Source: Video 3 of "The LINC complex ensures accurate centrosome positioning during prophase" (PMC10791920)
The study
The authors film human cells entering mitosis, with cell shape standardised on fibronectin micropatterns, and ask what controls where the two centrosomes sit relative to the nucleus before the nuclear envelope becomes permeable. They track centrosomes, nucleus and cell outline in 3D.

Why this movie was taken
It is part of a comparison of three untreated cell lines: RPE-1 (untransformed, near-diploid), U2-OS (osteosarcoma) and this one, MDA-MB-468 (chromosomally unstable breast adenocarcinoma). The cell is on a fibronectin line 10 µm wide and expresses histone H2B-GFP (magenta, chromatin) and tubulin-RFP (grey, microtubules). The large panel is the top projection; the strips on the right and below are lateral projections. Spinning-disc stacks of 17 planes, 0.5 µm apart, were taken every 20 s. The clock is min:sec, from -29:00 to 16:20; time zero is nuclear envelope permeabilization as assigned by the authors. Scale bar 10 µm.

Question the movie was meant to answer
How do cell shape, nuclear orientation, and the separation and position of the centrosomes change as this cell enters mitosis?

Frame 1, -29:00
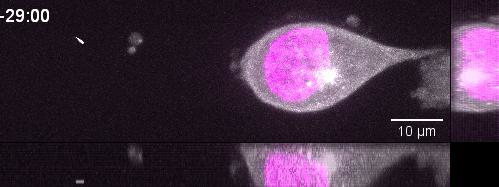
An adherent human cell that enters mitosis must dismantle its interphase layout and build a bipolar spindle. Its duplicated centrosomes nucleate microtubules and separate along the nuclear envelope, in other cells driven mainly by kinesin-5 (Eg5) and helped by dynein on the envelope or cortex (PMC8014196). Meanwhile adhesions loosen, actomyosin rounds the cell and chromosomes condense. Once the envelope is permeable, microtubules reach the kinetochores, so where the centrosomes sit by then sets the starting geometry for capture. The fibronectin line imposes a long axis, against which cell shape, nuclear orientation and the centrosome axis can be measured. Here the test is whether a chromosomally unstable line coordinates them as the other lines do.

At 29 minutes before permeabilization, this cell is probably in late G2 or very early prophase: H2B shows mottled chromatin filling an intact nucleus, without distinct threads. The cell is still polarised, with the nucleus toward the blunt end and a thin tail along the line, yet its body is about 18 µm wide, already overhanging the 10 µm strip. The nucleus, about 16 by 12 µm in outline, lies with its long axis some 60° from the line, more across it than along it. Tubulin converges on one strong focus at the flattened, tail-facing side of the nucleus, most simply an unseparated centrosome pair. A weaker spot at the lower surface of the nucleus, about 4 µm away, could be the second centrosome; this frame cannot settle that.

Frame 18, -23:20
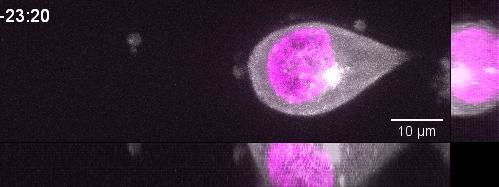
The cell is still preparing for mitosis and has barely begun to round. Its blunt end draws in by little more than 0.5 µm after -27:00, while the body stays nearly 19 µm wide. The tail's loss by -27:00 cannot be read simply as retraction, because the imaged volume shifted upward by about 2 µm then, cutting off the cell base, where the tail and the neighbouring cell's edge lie. The same cut accounts for most of the earlier shortening at the blunt end.

That shift also exposes a compact tubulin spot, about 5 µm from the main focus and mostly above it, beside the same tail-facing side of the nucleus. It persists from -27:00, much smaller than the main focus and without visible astral rays. It could be a second centrosome already separated vertically, something the top projection hides, or a microtubule or tubulin cluster that is not a centrosome; nothing here decides. The weak spot beneath the nucleus looks fainter after -27:00 mainly because the shift carries it to the lower edge of the volume, so it has not necessarily changed.

The main focus shows no splitting, and the nucleus stays intact with H2B still mottled; any coarsening is too slight to call condensation.

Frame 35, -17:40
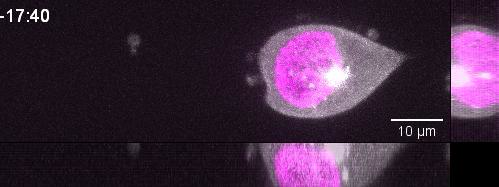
The cell keeps shortening from its blunt end. That edge advances steadily by about 2 µm toward the tapered end, while the taper shortens by less than 1 µm. Visible length falls from roughly 31 to 28 µm at a constant width of nearly 19 µm. From about -20:20 a lasting dent indents the blunt cortex, which suggests uneven retraction, probably from local cortical contraction or a remaining attachment below the imaged volume. Still teardrop-shaped, the cell is far from round.

The intact nucleus moves about 1.5 µm the same way without clear rotation, its long axis still lying across the line, and is probably carried by the contracting body. The main tubulin focus stays at its tail-facing side as a single mass, so there is still no sign that a centrosome pair is splitting there. The compact spot remains roughly 5 µm from it, mostly higher in the cell, and keeps its small size without forming an aster.

The weak tubulin spot beneath the nucleus persists at the lower edge of the imaged volume; its identity remains open. H2B is still mottled, without resolved chromosomes.

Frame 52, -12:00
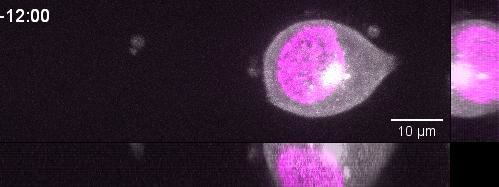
The cell continues to round, but the retraction has shifted from the blunt end to the taper. The tapered tip withdraws by nearly 2 µm while the blunt edge advances only about 1 µm, so visible length falls from about 28 to 26 µm with width a little over 19 µm. The dent in the blunt cortex smooths into a convex edge by -13:00; release of a residual attachment or a more evenly tensed cortex would both explain this. The remaining point suggests that the tail side is still tethered.

The centrosomes do not visibly keep pace with these shape changes. The main tubulin focus stays against the tail-facing side of the nucleus as one unresolved mass. In top view it lengthens slightly, from about 4.5 to 5.5 µm and toward the underside of the nucleus, which could be a first hint that a pair inside it is moving apart, though the adjoining compact spot may contribute. That spot stays small, 4 to 5 µm higher than the main focus, and the weak spot beneath the nucleus also persists.

The nucleus shifts about 1 µm sideways without clear rotation. Its H2B now shows more distinct dark gaps, possibly early condensation, but no resolved chromosomes.

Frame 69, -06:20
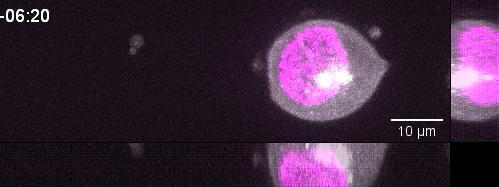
The cell now separates its centrosomes. The single tubulin mass elongates from about -08:40 and resolves by -07:20 into two adjoining asters, which lie about 3 µm apart by -06:20. Their axis runs roughly along the fibronectin line: one aster lies beneath the nucleus and the other at its tail-facing edge, about 1 µm higher in the cell. Kinesin-5 sliding of microtubules between them, with dynein at the envelope, probably drives this. In U2-OS cells, too, centrosomes separate mostly along the underside of the nucleus before the envelope opens (PMC7262599).

The main focus therefore held both centrosomes. The compact spot higher up, still seen beside the tail-side aster, is more likely another tubulin structure, although an extra centrosome is possible; about a fifth of MDA-MB-468 cells carried three or more in one study (PMC9578210).

Rounding proceeds in a late step: most shortening, from about 26 to 24 µm, falls in the last two minutes as both ends draw in, with width near 20 µm. H2B gaps become slightly more distinct, consistent with condensation. The intact nucleus shows no clear rotation, its long axis staying across the line, but its lower surface lifts by about 0.7 µm, probably as the rounding cell grows taller.

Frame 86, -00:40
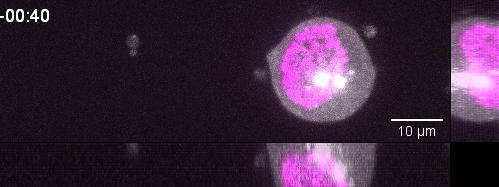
The cell finishes most of its rounding just before permeabilization, and its centrosome pair turns steeply out of the plane of the line while still only partly separated. Visible length falls from nearly 24 to 21 µm while width grows from 20 to nearly 21 µm. The tail-side point persists until about -01:40 and is gone by -00:40, probably as its last attachment releases under cortical tension. A new point on the blunt cortex from about -04:20 suggests a local tether remains there.

The two asters move to nearly 4 µm apart in projection by about -03:00, then return to just over 3 µm. Meanwhile the tail-side aster climbs the flank of the nucleus: its height above its partner grows from about 1 to 3.5 µm. Their real separation therefore rises from about 3 to nearly 5 µm by -01:40 and holds, and their axis tilts to roughly 45° from the substrate. Both still sit at the tail-facing part of the nucleus, far from opposite sides, so bipolarity would have to come later. The compact tubulin spot stands more clearly apart, tailward of and above the upper aster, still unidentified. The weak spot below stays near the cell base.

H2B gaps sharpen and the chromatin margin becomes lumpier, consistent with advancing condensation. The nucleus shows no clear rotation, its lower surface lifts by another 0.6 µm, and tubulin does not visibly flood it, consistent with an intact envelope.

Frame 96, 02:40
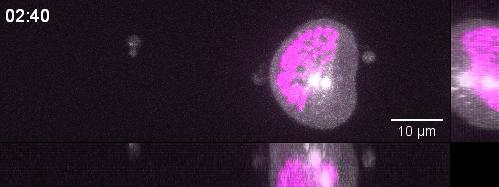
The cell has entered prometaphase with its centrosomes still close together. Around the asters, chromatin draws back over the first two minutes, leaving a crescent that spans only about half the circle around them, while fine tubulin specks spread nearby. This fits microtubules gaining access to the chromosomes after the envelope opens, though the projection hides individual contacts. The lower surface of the chromatin also lifts by almost 1 µm, so part of the clearing may be chromatin rising out of the imaged depth.

The asters approach from just over 3 to 2 µm in top projection, but their height difference grows from about 3.5 to 4.2 µm. The pair therefore continues the tilt begun before permeabilization, to about 65° from the substrate, at a nearly constant real separation of 4 to 5 µm; it has not collapsed. Two poles this close, facing chromatin mostly on one side, approach a monopolar arrangement that prometaphase forces must still resolve.

The compact tailward spot sits at the very top of the imaged depth and fades there after 01:40, so it most likely passes out of view, which says nothing about what it is. The spot near the cell base remains.

The cell keeps shortening past round: length falls steadily from about 21 to 18 µm as the tail-side cortex flattens and dents, while width reaches nearly 22 µm. The blunt-side point disappears, suggesting its tether released. Uneven cortical contraction probably drives this.

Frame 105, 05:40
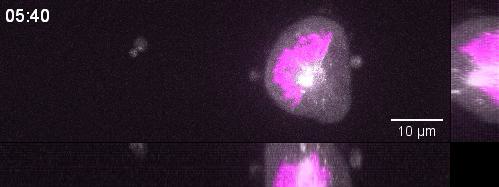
The two spindle poles now line up steeply in depth, so the top view looks almost down the spindle axis. The asters are separate at 02:40, but from about 03:40 they overlap in one broad mass, which becomes a compact focus by 05:40. The side views show why: both asters rise away from the cell base, the lower one by 1.5 to 2 µm between 02:40 and 04:00, while the upper one reaches the top of the imaged depth and can no longer be followed. This supports continued tilting over collapse into a monopole, but the separation can no longer be measured and true bipolarity stays unsettled.

The chromosomes gather closer to these poles. H2B gaps fill, mostly after 04:20, and the crescent shortens from about 17 to 16 µm and pulls away from the blunt-side cortex. Kinetochore capture and dynein-driven poleward transport probably contribute, alongside condensation. The lower surface of the chromatin also rises to almost 4 µm above the bottom of the volume, so some apparent shrinkage is chromatin leaving through the top. The crescent still lies mainly on one side, so no metaphase plate has formed.

The small tubulin spot near the cell base does not rise with the spindle. It brightens and stands apart as chromatin and asters lift away, and it gathers no chromatin.

Rounding has largely plateaued at about 17 by 21 µm; the tail-side dent smooths, but the outline remains asymmetric.

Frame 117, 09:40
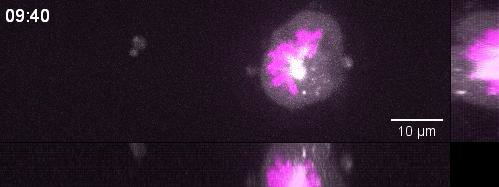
The chromosomes appear as a tighter, mostly one-sided rosette around the pole that remains in view. The H2B crescent shortens from about 16 to 13-14 µm and, mostly after 07:40, breaks into thick lobes radiating from the tubulin focus, probably bundled chromosome arms. From about 07:00, tubulin extends between these lobes, perhaps as forming kinetochore fibres. This fits capture and poleward transport, as in the prometaphase rosettes that dynein builds in other human cells (PMC5832872), but the tail-facing side stays open and no metaphase plate appears. Chromatin runs out of the top of the imaged depth, so only its lower part is seen and the true size of the rosette is unknown.

The top view still shows a single focus. In the side views tubulin forms a cone, narrow toward the cell base and more than 6 µm wide at the top of the volume, as expected of the lower half of a steeply standing spindle. A monopole-like arrangement remains possible because the upper half is out of view.

The compact spot now nearly 5 µm from the focus, clearest from 07:40, is the small spot that lay beneath the nucleus before permeabilization, followed without a gap and still close to the cell base. It is therefore not the tailward spot that faded at the top of the volume. It gathers no obvious chromatin, so a non-centrosomal cluster is more likely than an extra centrosome.

Rounding had not quite plateaued: a tail-side bulge withdraws between 07:00 and 08:20, bringing the cell to about 16 by 19 µm.

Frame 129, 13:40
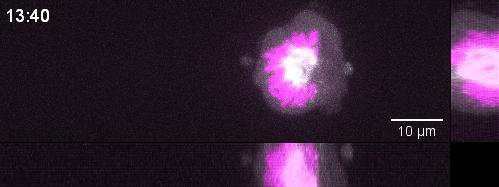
The chromosomes stay in a mostly one-sided rosette until 13:00, so this prometaphase has not progressed to a metaphase plate. The H2B lobes reshuffle only slightly around the tubulin focus, with a small isolated piece near the rosette at 11:40 and another at its rim at 13:00, possibly chromosomes or arms not yet gathered in, or the tips of lobes cut by the edge of the volume.

The abrupt change at 13:20 to 13:40 is mostly a shift of the imaged volume, upward by about 4 µm, away from the cell base. It drops the substrate out of view and exposes upper chromatin that had been cropped away. The rosette is therefore larger than it had seemed, about 15 µm across, and it wraps most of the way around the spindle, leaving a gap of roughly 70° on the tail-facing side. The shrinkage seen since 02:40 was partly chromatin rising out of the imaged depth. Tubulin now forms a broad, partly hollow mass extending through most of the depth, narrowing toward the base, with chromatin along its flanks. This favours a tall, tilted or vertical spindle with chromosomes around its sides, but distinct poles are still unresolved, so a monopole-like arrangement remains possible.

The small basal tubulin spot persists to 13:20, then drops out through the bottom of the volume with the shift. From 10:20, a blunt-side cortical dent persists, consistent with uneven contraction.

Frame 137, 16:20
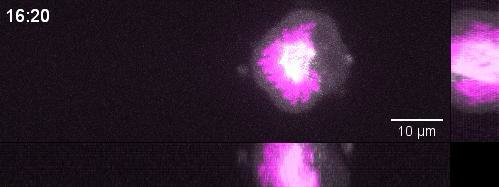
The cell is still in prometaphase when the movie ends, with no metaphase plate and no anaphase in view. The imaged volume shifts up slightly more by 14:00 and then holds. The chromosomes form a horseshoe around the spindle, open only toward the tail side; its lobes keep rearranging, and two rim lobes extend slightly toward the gap, probably as microtubules reposition them. Tubulin spans the imaged depth as an oblique mass flanked by chromatin. In the side views it is widest, 6 to 8 µm, around and above the middle of the volume and narrows both toward the base and, less strongly, toward the top. This is the outline expected of a tall, steeply tilted bipolar spindle seen from above, with chromosomes arranged around it. The poles themselves lie at or beyond the edges of the volume, so bipolarity is favoured but not proven.

A faint tubulin spot appears tailward of the spindle at 14:00, at the top of the imaged depth, and weakens in the last minute. It is not the basal spot, which is now below the volume. It could be the compact spot that left through the top around 02:00, but the gap is too long to be sure.

The blunt-side dent smooths and a tail-side bulge withdraws, showing continued cortical adjustment.

Overall, this cell entered mitosis with late rounding, no clear nuclear rotation and centrosomes only 4 to 5 µm apart and tilted in depth, leaving spindle assembly to finish after permeabilization.

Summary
A cell entering mitosis loosens its adhesions and rounds by actomyosin contraction, while its centrosomes separate to set up spindle assembly once the nuclear envelope opens. At -29:00 this cell was teardrop-shaped on its line, with an intact nucleus and one strong tubulin focus on the tail-facing nuclear side. Its visible length fell from about 31 to 26 µm by -12:00 and to 21 µm by -00:40, as first the blunt end and then the taper drew in. The centrosome pair resolved only at about -07:20. It reached nearly 5 µm by -01:40 as the tail-side aster climbed the nuclear flank, tilting the pair to about 45° by -00:40, while chromatin gradually coarsened and the nucleus lifted about 2 µm.

After permeabilization, chromatin drew into a one-sided crescent around the asters, whose axis steepened to about 65° at a constant separation (02:40). Asters and chromatin then rose, the upper aster reached the top of the imaged depth, and the top view showed one focus in a lobed rosette (09:40). An upward shift of the volume at 13:20 to 14:00 revealed more chromatin, in a horseshoe around a tall tubulin mass. At 16:20 the cell was still in prometaphase, with no visible metaphase plate; a steep bipolar spindle is favoured but unproven.

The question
The movie answers partly. Shape is clear: the cell goes from an elongated teardrop (-29:00, -12:00) to nearly round (-00:40), with the last steep shortening after about -08:20. The nucleus lies with its long axis 60 to 70° from the line and shows no clear in-plane rotation; tilt in depth cannot be judged because the nucleus is cropped. Centrosome separation is late and incomplete: the asters resolve at -07:20 and, at -00:40, lie nearly 5 µm apart, both on the tail-facing part of the nucleus, not on opposite sides. Their axis runs roughly along the line, near the short axis of the nuclear outline, at -06:20, but tilts out of plane mostly before permeabilization. Poles are unresolved after about 03:40. In the companion movies one RPE-1 and one U2-OS cell reach permeabilization with centrosomes about 8 and 13 µm apart in projection, against about 3 µm here. One cell of each cannot show whether this is typical of MDA-MB-468.

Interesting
1. Two compact tubulin spots lie outside the asters. One, above and tailward (-12:00, -00:40), leaves through the top of the volume around 02:00. The other sits beneath the nucleus from -29:00 and stays near the cell base until 13:20 (seen at 09:40). About 20% of MDA-MB-468 cells had three or more centrosomes in one study (PMC9578210), so an extra centrosome is possible. Neither gathers visible chromatin, and the RPE-1 and U2-OS cells also carry tubulin spots away from their asters, which favours cytoplasmic clusters. Confidence is moderate that there are two spots and low for their identity. Centrin and pericentrin labelling would test this.

2. The chromosomes stay open on the tail-facing side of the poles to the end, as if the close, same-side centrosomes left a lasting asymmetry. The gap narrows from about half the circle at 02:40 to some 60 to 70° at 16:20, though the shift in depth contributes, and a steep spindle with chromosomes around it could look similar. Confidence is moderate for the asymmetry and low for its cause. Full-depth imaging with kinetochore and centrosome markers, plus altering Eg5 activity before permeabilization, could test it, with longer imaging for lagging chromosomes.

3. Retraction shifts from blunt end to taper, and pointed cortical sites vanish around permeabilization. This suggests adhesions release one after another. Confidence is moderate for the sequence and low for the mechanism. Paxillin and myosin imaging at the base, or constitutively active Rap1 to hold adhesions, would test it.

